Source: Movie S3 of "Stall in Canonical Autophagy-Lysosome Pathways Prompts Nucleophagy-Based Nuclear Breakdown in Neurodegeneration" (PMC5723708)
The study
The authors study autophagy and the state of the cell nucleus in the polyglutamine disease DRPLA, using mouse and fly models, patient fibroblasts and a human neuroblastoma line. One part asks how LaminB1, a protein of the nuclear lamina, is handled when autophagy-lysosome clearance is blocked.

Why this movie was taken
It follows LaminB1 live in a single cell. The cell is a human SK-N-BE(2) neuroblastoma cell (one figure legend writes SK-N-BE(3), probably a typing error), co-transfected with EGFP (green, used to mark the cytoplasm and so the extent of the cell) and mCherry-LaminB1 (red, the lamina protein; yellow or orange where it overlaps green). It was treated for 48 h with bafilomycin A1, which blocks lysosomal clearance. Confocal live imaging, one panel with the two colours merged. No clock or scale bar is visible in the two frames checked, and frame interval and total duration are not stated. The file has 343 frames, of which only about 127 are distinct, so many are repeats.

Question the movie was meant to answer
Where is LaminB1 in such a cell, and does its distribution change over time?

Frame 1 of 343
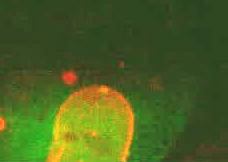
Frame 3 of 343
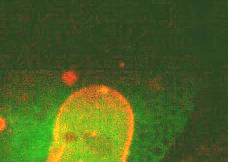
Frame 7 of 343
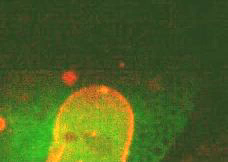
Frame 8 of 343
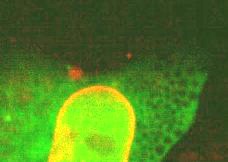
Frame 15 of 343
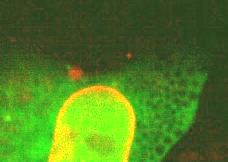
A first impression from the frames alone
The small LaminB1/EGFP body may trace back to a spot beside the nuclear rim that was at first EGFP-rich with little LaminB1. Seen: in frames 8-29 a small EGFP-rich spot sits just outside the rim, on the vesicle side of the apex, with no obvious LaminB1. In frame 38 a body with clear LaminB1 lies in nearly the same place, almost touching the rim. In frames 48-67 it is still close. By 76-91 it lies well away toward the lobe. In frames 1-7 the rim has a bright LaminB1 thickening a short distance from where the spot appears, and in 16-19 a LaminB1 focus lies on the nearby shoulder and is gone by 23. The notes treated these as separate and found no budding. Inference: the order (rim thickening, adjacent spot, LaminB1-positive body, departure) is the nearest thing here to a nucleus-to-cytoplasm transfer. It could also be an autophagic vesicle docking and taking up lamin. Against this, the view jumps between frames 7 and 8, the change in LaminB1-to-EGFP balance could be a change of depth, and the detachment itself is not resolved.

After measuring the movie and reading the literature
Lamin speck leaving nucleus: already the paper's claim
In the one cell filmed, a green speck beside the nucleus probably already carries weak lamin signal before it brightens and moves away, and its link to the nuclear edge is the sequence the authors already mark with arrows, though release from the nucleus is never seen.

The question is whether a small body that ends up away from the nucleus began as an EGFP-rich, lamin-poor spot at the nuclear edge and then gained LaminB1. There is one cell and one event. Raw channels, depth and membrane markers are missing, so origin and mechanism cannot be tested.

The spot is real. Without repeated frames it spans three images (starting at 8, 16 and 23), 3-4 pixels outside the rim. It probably is not lamin-free. Its red excess beats every control position, on the rim and in the cytoplasm, in 3 of 3 images. But colour is stored at reduced resolution, and the pure colour signal beats the green-spot controls in only 1 of 3 images and the rim controls in none. Weak lamin is likely by image 23 and unproven before.

Red then rises at image 31, one image earlier than reported. Early red values (30, 36, 41) are below all 11 later ones (51-90), while green changes little. Taken alone that favours a real gain. However, a separate large LaminB1 body doubles in the same step, and the two bodies' changes from image to image correlate (r=0.67, n=13, permutation p=0.007), also after image 31 alone (r=0.64, n=10). Shared changes point to plane or display. This is not decisive: without the one big step p is 0.055, absolute levels do not correlate, and in images 8 and 16 the large body was bright while the spot was dim.

The body then moves away, from about 6 to more than 30 pixels from the rim. That part is solid.

The link from the rim thickening in frames 1-7 to the spot in frame 8 is the weakest. The thickening carries both colours, as the later body does. But between those images it shifts (+8,-6) pixels; two separate bodies shift in a similar direction and the nucleus hardly moves. A body already outside, overlying the edge, fits at least as well as a released bud. The brightness also changes sharply at that step, and no neck or gap appears.

The paper makes the same link. Figure 7B puts its arrow on the rim thickening, then follows the body outward, and the text calls it LaminB1 exit. Figure S7K-L shows that such cells carry more lamin puncta with bafilomycin, with some in controls too. The panels skip the dim images. The nearest other papers opened track lamin-negative buds (PMC3206950), OTX2 vesicles (PMC9971051) and SRC-3 buds (PMC6830083).

So the main inference is already the paper's claim. What is left, lamin signal rising after EGFP, is one event that plane and compression may explain.

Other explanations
Probabilities are for the cause of the sequence; (a) concerns origin and can hold together with the best explanation.
(a) Lamina bud released between images 7 and 8, the authors' reading (about 0.3). For: two-colour rim thickening near the later spot, then outward motion. Against: 0 images show a neck or rim gap; the step coincides with a change of plane/brightness (green saturated pixels 0 to 2558); 2 of 2 separate bodies shift the same general way while the nucleus barely moves, which fits a body already outside and overlying the edge.
(b) Real loading of LaminB1 into an EGFP-rich compartment (about 0.15). For: all 3 early red values below all 11 later ones. Against: the step is shared by the big body; no LC3 or membrane marker.
(c) Two objects: EGFP patch in 8-23, LaminB1 body arriving in 31 (about 0.15). For: images are widely spaced and a second faint red patch is present in image 23. Against: hand-set positions are continuous within about 1-4 px per image up to 31.
(d) Early red is a compression or rim-glare artefact (about 0.25). For: Cr beats green controls in 1 of 3 images, rim-angle maxima in 0 of 3. Against: red itself beats both control sets in 3 of 3.

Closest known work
PMC5723708 (source, opened): same cell and event, read as LaminB1 exit; differs only in skipping images 8-23.
PMC3206950 (opened at passages): time-lapse with lamin B1-mCherry of nuclear budding in interphase, coupled to cytoplasmic blebs; but the buds are lamin B1-negative chromatin with lamin B1 at the stalk, not a LaminB1 punctum leaving.
PMC9971051 (opened at passages): OTX2 leaves HeLa nuclei in lamin A/C-wrapped budding vesicles, goes to lysosomes and is secreted, and rises with BafA1; different cargo and lamin, mostly fixed cells and EM in the passages read.
PMC6830083 (opened at passages): SRC-3 nuclear buds and lamin B1 release to the cytoplasm in MCF-7; no tracked LaminB1 punctum in the passages read.
PMC12937539 (not openable; title only, from a correction notice): lamin A nucleophagy and secretion with vesicles.
Searches: checks. What is left as new: only the three dim-red images before the body brightens.

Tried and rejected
First nucleus mask failed, replaced by a circle fit. First rim-angle null was contaminated by the big body, redone without it. An automatic long track locked onto the rim and is discarded; positions to frame 105 are hand-set from DoG maxima. Focus test on absolute levels came out negative; the step-to-step test was added after that and is positive but leans partly on one step. Step co-movement of spot and big body is modest and not tested for significance (x r=0.46, y r=0.33, n=12). Green contrast in the polar frame was too noisy to use.

